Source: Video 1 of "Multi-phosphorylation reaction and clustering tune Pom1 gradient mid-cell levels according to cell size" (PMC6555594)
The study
The authors examine how Pom1, a kinase distributed in a graded pattern from the poles of rod-shaped Schizosaccharomyces pombe cells, behaves at the plasma membrane, using single-molecule tracking, confocal and TIRF microscopy, and a series of pom1 mutants.

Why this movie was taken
It is a fast TIRF recording of unmutated Pom1 tagged with GFP in a living cell. TIRF excites only fluorescence close to the coverslip, so the signal is from Pom1-GFP at the cell cortex and not deep cytosol. Bright patches, in white to grey, are what the authors call Pom1 clusters; brighter means more Pom1-GFP. Single panel. Small targets mark clusters the authors chose to follow. The thin yellow-orange lines are not explained; they probably trace the cell outline. One image every 100 ms for about 8 s, clock in the upper left, played at roughly real time (frames may repeat). No scale bar is visible.

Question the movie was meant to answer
How do individual Pom1 clusters at the cortex behave over seconds, in position, number, shape and brightness?

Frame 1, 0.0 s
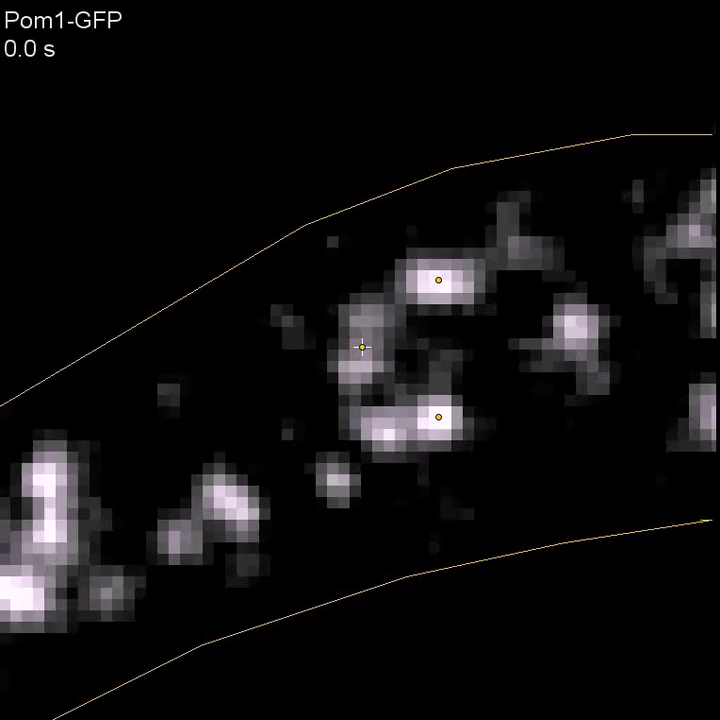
Pom1 is a DYRK-family kinase that fission yeast uses to mark its cell ends. Other work shows that the microtubule-delivered protein Tea4 brings a PP1 phosphatase to the poles, where Pom1 is dephosphorylated and binds the membrane; it then spreads along the cortex and autophosphorylates, which promotes its release to the cytosol [PMC4547846]. A different view is that Pom1 sits in stable oligomers that land on and leave the membrane as preformed units, with landing most frequent at the poles [PMC6524964]. Either way Pom1 falls toward mid-cell, where it restrains the mitotic inducer Cdr2 and helps position division. The movie asks what single clusters do over seconds: stay put, slide, split, fuse, or gain and lose molecules.

At the start, Pom1 is unevenly distributed on the membrane. Pom1-GFP sits in discrete patches of very different brightness, separated by cortex with little detectable signal, though sparse or fast-moving molecules could lie below the display threshold. Two marked clusters are rich in Pom1; the third is dimmer and drawn out, and could be assembling, dispersing or simply small. The lower bright one has a second peak beside it, so it may be two neighbours blurred together by limited resolution or one irregular cluster. One frame cannot separate these, nor does this stretch of cortex reveal which way the pole lies.

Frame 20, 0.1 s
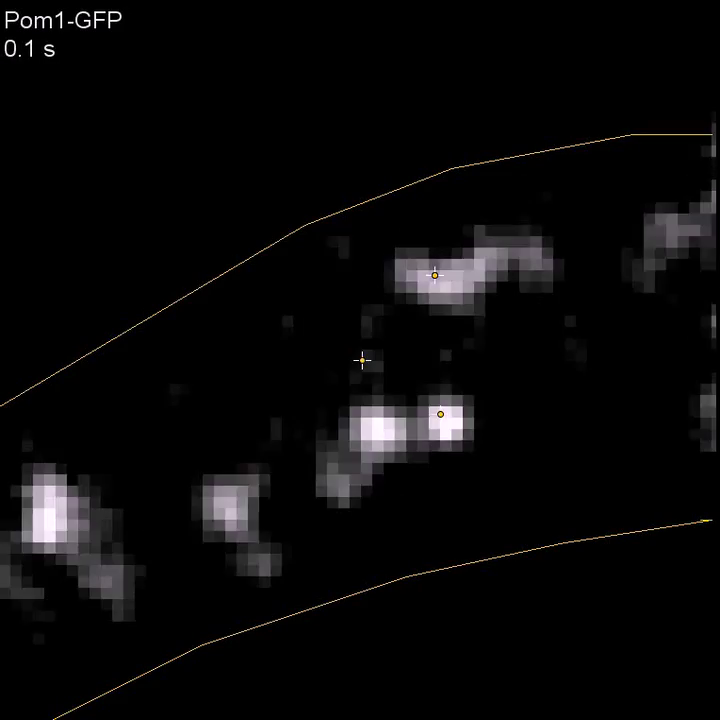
Pom1 clusters change their content within a single 100 ms interval, and neighbours do so independently. The drawn-out marked cluster has almost gone, leaving its target over nearly empty cortex, and an unmarked bright cluster deeper in the field and the very bright patch at the opposite edge have also largely vanished. The upper marked cluster stays in place but dims and now connects with faint Pom1 beside it. The lower marked cluster keeps its brightness, while its neighbour brightens, so photobleaching alone cannot explain the losses.

Pom1 may be detaching into the cytosol, or diffusing laterally until it is too sparse to detect; peripheral membrane proteins can move a few hundred nanometres in this time. The vanished marked cluster could even have passed molecules to the brightening neighbour just below it. Blinking, noise and small shifts out of the TIRF layer may contribute. The lower double peak, ambiguous before, now looks like two clusters separated by a dimmer gap.

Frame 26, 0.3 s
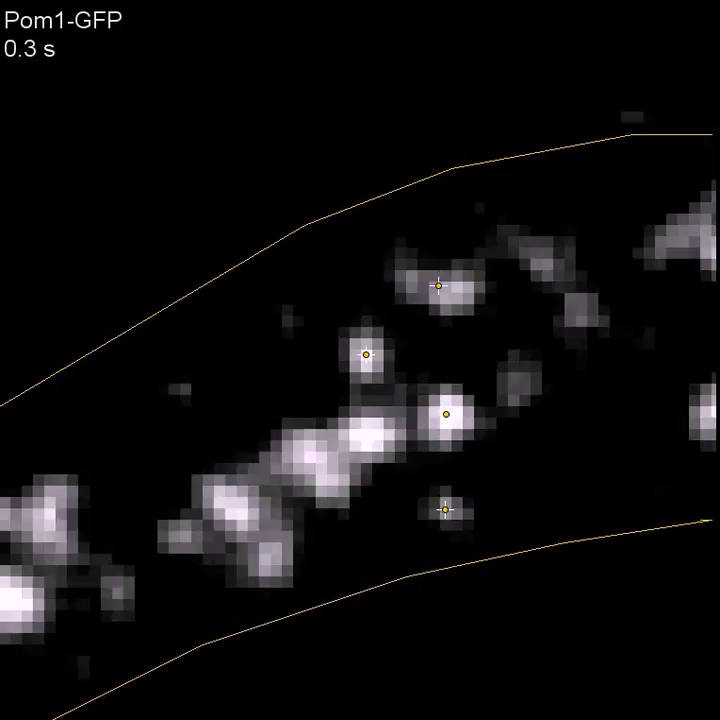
Pom1 signal builds up at several sites on the cortex, faster than slow delivery and stepwise assembly would suggest; landing of preformed clusters, as proposed from other work [PMC6524964], would be fast enough. The marked cluster that had nearly vanished returns at essentially the same place, first as a dim streak joined to its lower neighbour, then as a compact spot. My earlier note treated its loss as possible dispersal; a brief fluctuation at a persisting site, or rapid refilling, now seems likelier. The neighbour dims as the streak appears, but then both brighten, so simple transfer between them cannot account for the gain. Pom1 probably also arrives from the cytosol or from the dilute membrane pool, although blinking and axial movement could contribute.

A newly marked, faint cluster near the lower cell edge is present in two successive images, consistent with early assembly. The bright marked cluster stays nearly fixed and rich in Pom1, while the upper one separates from its side arm. Unmarked clusters between that neighbour and the patch at the opposite edge of the field brighten into a near-continuous chain, but overlap alone does not show fusion.

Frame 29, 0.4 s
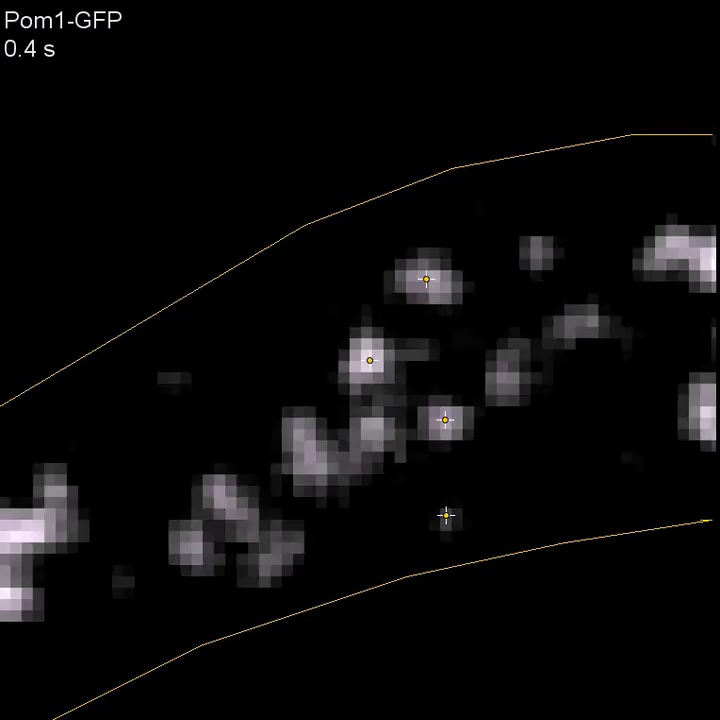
Pom1 content falls across much of the mid-field within 100 ms, while the cluster positions barely change. The bright marked cluster loses much of its signal in place, and the chain of unmarked clusters dims and breaks into separate patches, as expected if it was neighbouring clusters blurred together and not a fused structure. The marked cluster that had returned stays bright, and patches at both ends of the field remain rich in Pom1, so bleaching or a uniform focus change cannot explain the pattern; a local shift within the TIRF layer could contribute.

Dimming without matching gain nearby favours release to the cytosol, or spreading into a membrane pool too dilute to see, over transfer between clusters. Autophosphorylation could drive that release, but it is not visible here. The upper cluster becomes more compact, so its small shift may be redistribution and not sliding. The faint cluster near the lower edge fades, which weakens my suggestion that it was assembling.

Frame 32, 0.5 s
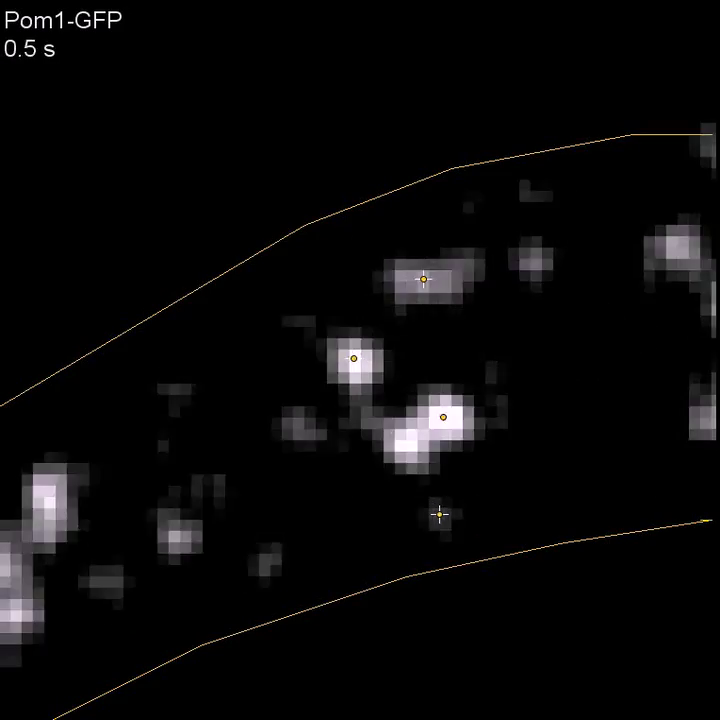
Pom1 refills some cortical sites while others empty, again within 100 ms. The bright marked cluster that had dimmed regains its signal in place and becomes one of the richest on this cortex. My last note favoured release of its Pom1; that now looks too firm, since a brief fluctuation at a persisting site, through fast exchange, blinking or axial movement, would also fit.

Beside it a second bright peak appears, while the dimmer neighbour a few pixels away is gone. That neighbour may have slid closer and gained Pom1, or one patch dispersed as another formed. The two peaks remain distinct, so this is contact or overlap, not clear fusion.

Patches on both sides of this pair shrink or vanish, so lateral transfer could contribute, though recruitment from the cytosol is equally possible. The returned marked cluster stays rich while shifting slightly, the upper one dims and spreads, and the faint one near the lower edge persists without growing.

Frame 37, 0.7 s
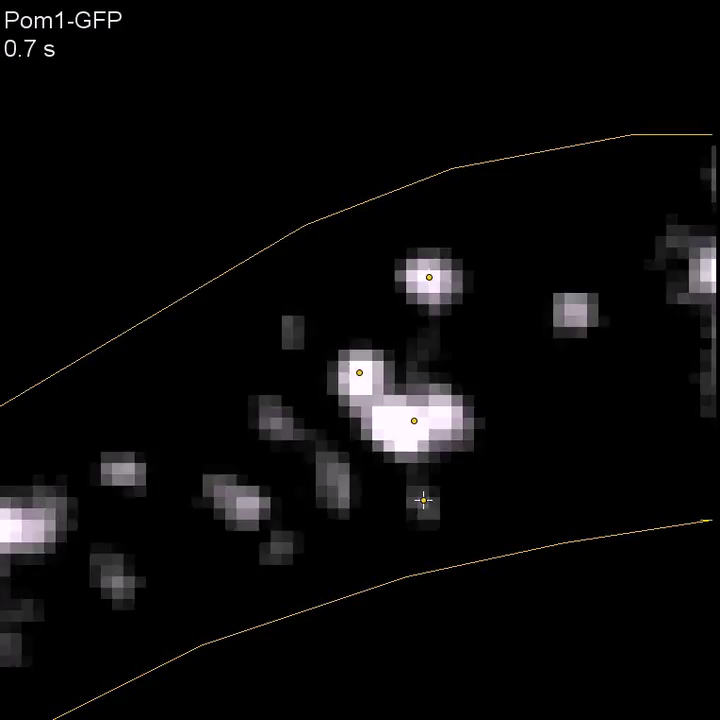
Pom1 is concentrating into fewer, richer clusters at mid-field, and two of them now appear to be merging. The paired peaks I called contact or overlap lose the gap between them and stay joined for two successive images, with the brightest part shifting toward the former second peak. Fusion is now more plausible, though display saturation and limited resolution could still hide two neighbours. The returned marked cluster shifts once toward this body, at 0.6 s, then holds its place; it touches the body partly because the body itself has grown. Small lateral movement in the membrane could explain the shift, but growth on one side would look the same.

The upper marked cluster condenses from a dim, broad patch into a compact, brighter one, so its earlier spreading was not the start of dispersal. Drawing in its own scattered Pom1 could explain part of this, with recruitment from the cytosol or dilute membrane pool adding more. Elsewhere small patches appear and fade, and the faint marked cluster persists without clear growth, so the gain is local.

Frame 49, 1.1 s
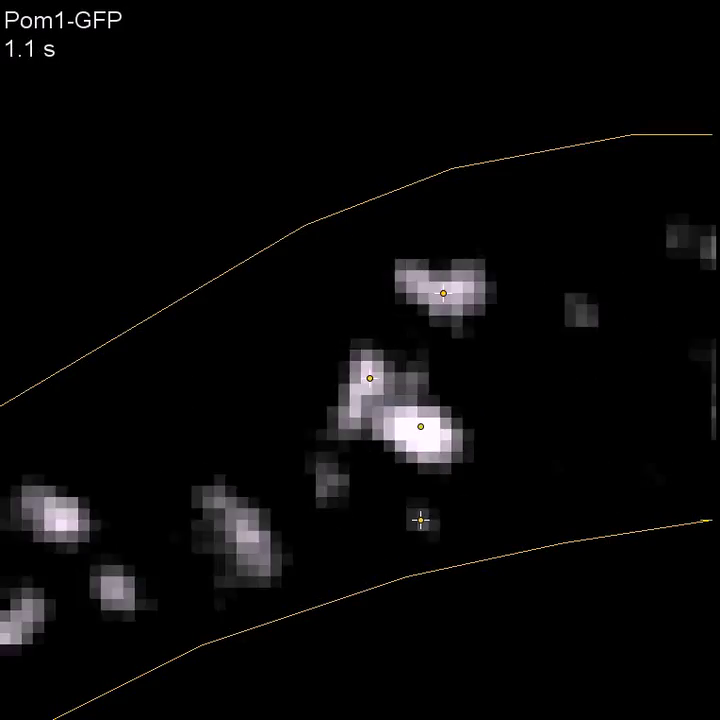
Pom1 clusters make and lose contact reversibly, while the Pom1 inside them rises and falls within 100 ms. The returned marked cluster separates from the central body, dims nearly in place, then brightens and joins it again before becoming a weak, drawn-out patch. Its approach was therefore contact, not lasting fusion. The central pair first shrinks to one compact peak and later gains and loses side material; fusion remains possible, but one partner may simply have emptied. When both clusters brighten together, transfer between them cannot be the only source, so recruitment from the cytosol or dilute membrane pool probably contributes, though axial movement could also matter.

The upper marked cluster is brightest while compact, then dims and broadens into two lobes that stay connected. This may be the start of a split, or Pom1 collecting beside a shrinking cluster. The faint marked cluster persists without growing, creeping toward the nearby cell edge by an amount close to the position uncertainty.

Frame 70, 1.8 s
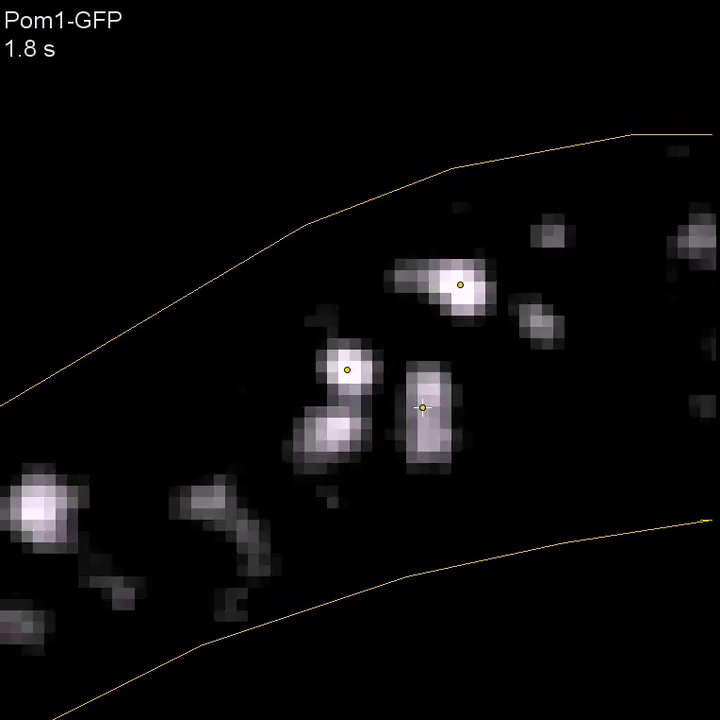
The central Pom1 cluster disperses over about half a second, in steps and with one partial refill. It stays very rich until 1.3 s, loses roughly a third of its signal by 1.4 s as it grows an arm toward the upper cluster, regains some at 1.6 s, and ends as a dimmer, evenly filled bar with about half of its earlier signal. Pom1 is probably spreading along the membrane and also detaching, though unresolved neighbours could look the same. The returned marked cluster beside it stays in place, weakening at 1.6–1.7 s and becoming rich again at 1.8 s.

Next to these, the faint unmarked patch gains Pom1 abruptly at 1.3 s, breaks into pieces and regathers as a substantial cluster. Pom1 shed by the central body might feed it, but that body was still full when the gain began, so the cytosol or dilute membrane pool is a likelier first source.

The upper cluster nearly empties by 1.3 s, then recovers as one compact peak, offset toward its former far lobe, with only a weak side arm. My possible split was therefore not sustained. The faint marked cluster gains several-fold more Pom1 at 1.6 s but is gone at 1.7 s, a brief pulse and not lasting assembly; its apparent creep did not continue.

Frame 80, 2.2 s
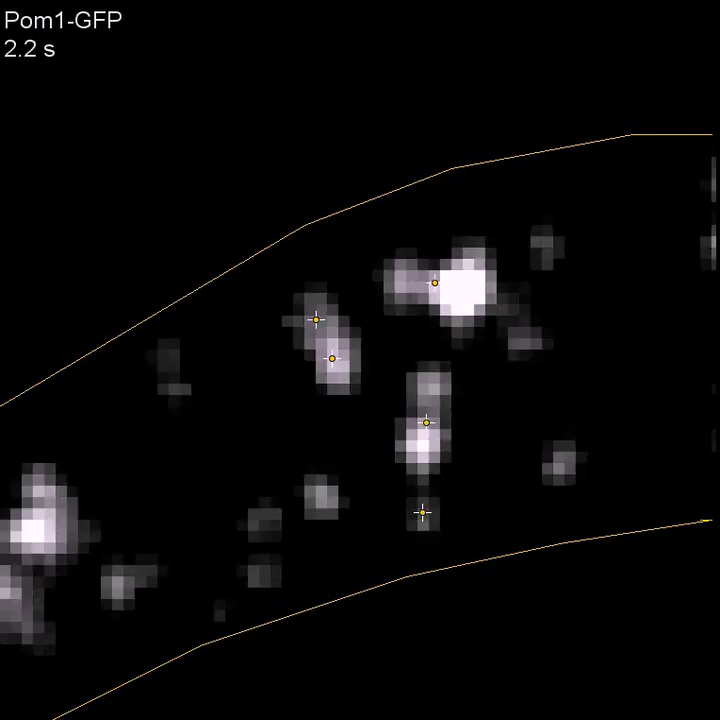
Pom1 continues to cycle through sites that outlast their contents. The central cluster's even bar refills at its lower end by 1.9 s, then dims and narrows to a bright core with a weak upper lobe. The dispersal I described was therefore partial and reversible. The upper cluster's side arm briefly nearly matches the main peak, then fades while that peak becomes very rich. Pom1 could be passing between the connected lobes, but both gained first, so recruitment probably contributes.

The marked cluster beside the central one dims, refills as a compact peak slightly displaced, then at 2.2 s stretches into two dimmer lobes, now marked separately. This fits an early split, with Pom1 spreading or detaching as well, but the lobes remain joined and a newly arriving neighbour would look similar. Its unmarked neighbour has meanwhile broken up, leaving a small patch. A faint cluster is marked near the lower edge again, too weak to call assembly.

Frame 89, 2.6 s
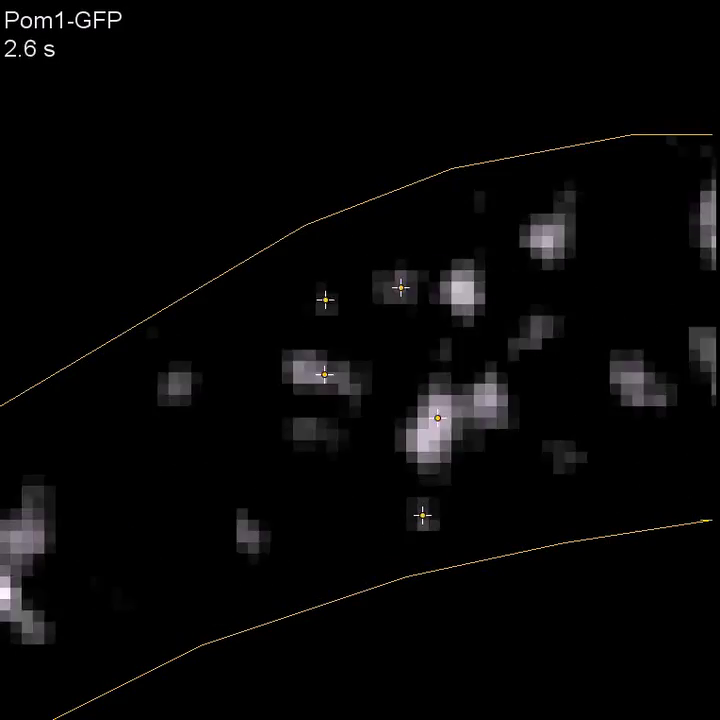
Pom1 clusters here separate in two ways: one chiefly by losing its contents, another while its lobes also move apart. The upper cluster gains Pom1 in both lobes at 2.3 s, loses most of it by 2.4 s to become a dim, even bar, then by 2.6 s resolves into a weak marked patch and a richer unmarked one, each near its former position. Pom1 probably detached or diffused away, emptying the bridge; this could be a true split, or the parting of two neighbours that had been blurred together.

The two-lobed cluster beside the central one widens its spacing by about a quarter at 2.3 s, as in an early split, but by 2.4 s the upper lobe is a trace and the lower has vanished. The lower returns as a drawn-out patch, still farther from the trace, yet the gap breaks continuity and new recruitment could explain it.

The central cluster shifts its richest part to the upper lobe, then refills its lower end and touches a neighbour that was absent at 2.4 s. Because other patches brighten during the losses, uniform defocus is unlikely. The faint cluster near the lower edge persists, still without growing.

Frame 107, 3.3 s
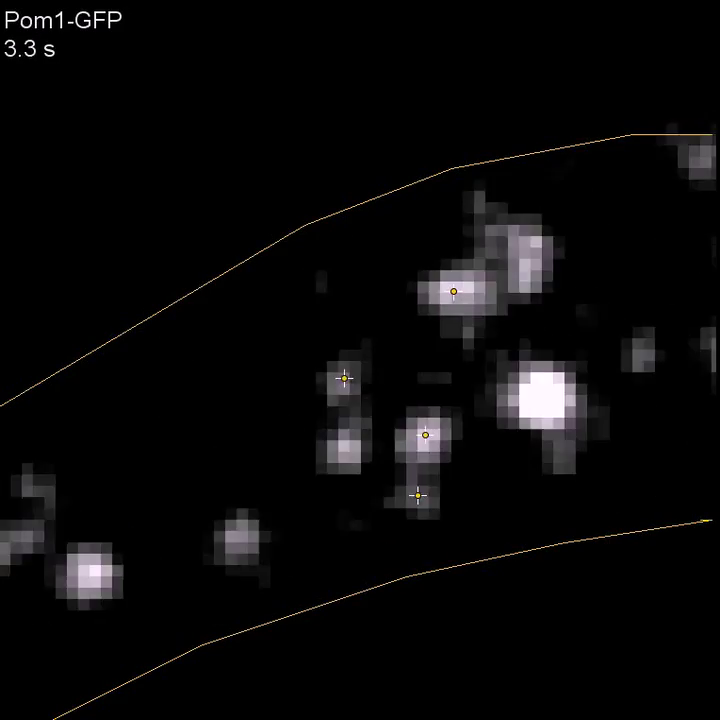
Pom1 clusters can part while both remain rich. The upper pair reconnects at 2.7 s as its marked patch gains strongly; both are rich at 2.8 s, then lose their bridge by 2.9 s, leaving two compact peaks through 3.1 s. This is the strongest split candidate so far, although two persistent neighbours could briefly overlap. One peak then fades within 200 ms while the other survives and links to a deeper neighbour.

The two marked lobes of the side cluster give way at 2.7 s to one drawn-out patch lying between their sites, a possible re-merging. It contracts to a weak spot near the lower lobe's site by 2.9 s, and at 3.2 s a new unmarked patch appears just below it, too far away and too sudden to be the old upper lobe.

The central cluster condenses at 2.7 s as its side neighbour vanishes, dips, is full again at 3.0 s, and then loses about a third of its Pom1 almost in place by 3.3 s. The faint cluster near the lower edge persists and briefly broadens, without lasting growth.

At 3.3 s a display-saturating Pom1 cluster appears close to a moderate patch seen at 3.2 s. The nearby losses look too small to supply it; bulk arrival from the cytosol is plausible, as is a bright structure entering the TIRF layer.

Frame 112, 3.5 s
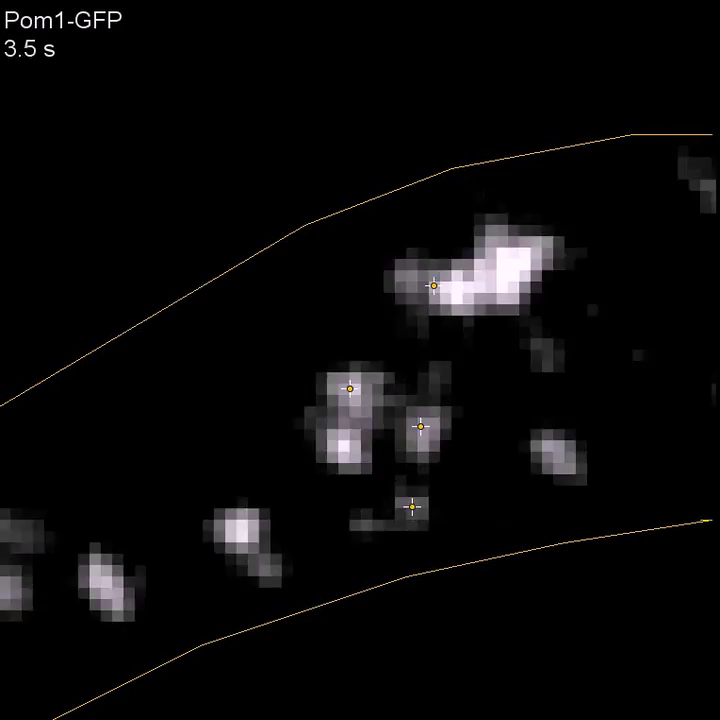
The very rich Pom1 cluster that appeared at 3.3 s does not last. By 3.4 s it has given way to two moderate patches, one near its former core and one where its short tail lay, and by 3.5 s only the tail-side patch remains substantial. Pom1 may have fragmented and then detached, but so short a burst makes the stable bulk arrival I considered less likely, and brief entry of a bright structure into the TIRF layer more likely.

The upper marked cluster and its deeper neighbour both gain Pom1 as a bridge fills between them, forming one long, rich body. This is a fusion candidate, though two peaks remain discernible. Pom1 shed from the collapsing cluster could contribute, but a distant cluster also surges at 3.4 s and falls back, so local transfer cannot explain every gain.

Beside the central cluster, the weak marked spot refills by 3.5 s and touches the newer unmarked patch below it, making a side pair. These are not the two lobes that parted at 2.3 s, so the contact joins neighbours of separate origin and does not show a split being reversed.

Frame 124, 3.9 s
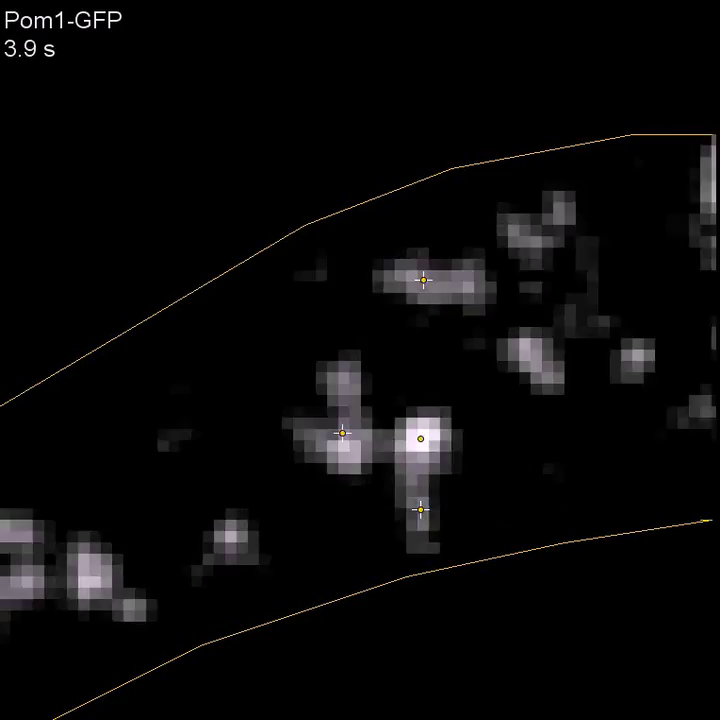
Pom1 accumulates in place in the central cluster while the large upper body disperses. The central cluster is weak at 3.6 s, then becomes compact and much richer through 3.8 s and stays rich at 3.9 s. Bleached GFP does not recover, so bleaching alone cannot explain its earlier decline; new Pom1 probably arrived from the cytosol or dilute membrane pool, with axial movement a lesser possibility.

The upper body's two peaks partly blend into one broad patch by 3.7 s, strengthening the fusion candidate. The patch then retracts to a core with a weak arm, and ends as a dim bar joined to the marked side patch, with scattered Pom1 nearby. Spreading plus detachment fits this loss, so any fusion was brief.

The side pair nearly empties at 3.6 s, returns as one small patch at its lower site, where the target now sits, and regains its upper lobe at 3.9 s. The two sites can therefore empty together and refill separately. At 3.9 s the central cluster bridges to the pair and to the faint cluster near the lower edge, without clear fusion.

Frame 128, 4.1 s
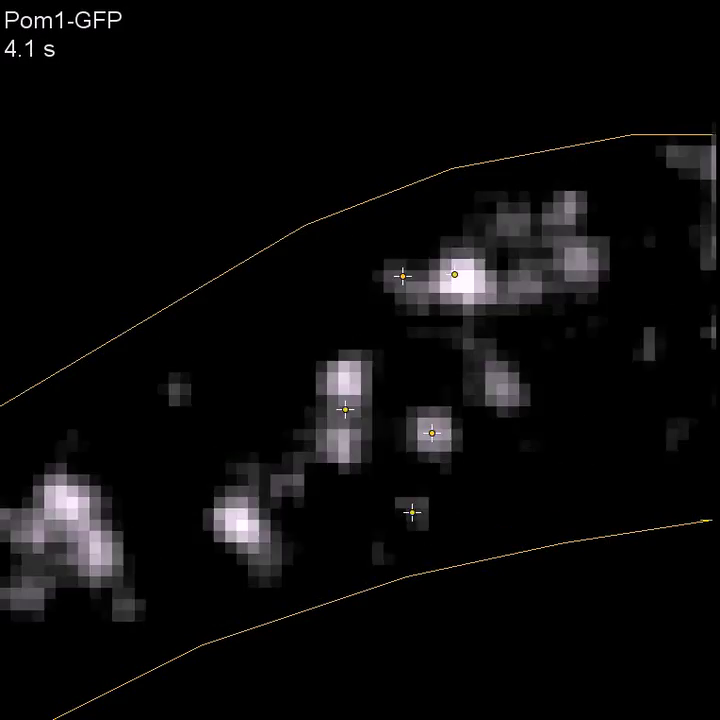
The upper Pom1 body refills and then redistributes along its own length, so the dispersal I described was only a brief dip. Its dim bar becomes rich from end to end by 4.0 s and joins scattered Pom1 deeper in the field. By 4.1 s Pom1 is concentrated in one very bright peak at the deeper end, with a weak remnant, now marked separately, at the other. Pom1 may have moved along the bar, or one end released it while the other recruited more. The two parts remain connected, so this is at most the start of an uneven split.

The central cluster drops both bridges while staying rich at 4.0 s, so those contacts were not fusions, then loses much of its Pom1 almost in place. Net detachment fits, since other patches brighten and uniform defocus is unlikely. The side pair blurs into one dim bar, then regains two peaks, still joined. The faint cluster persists without growth.

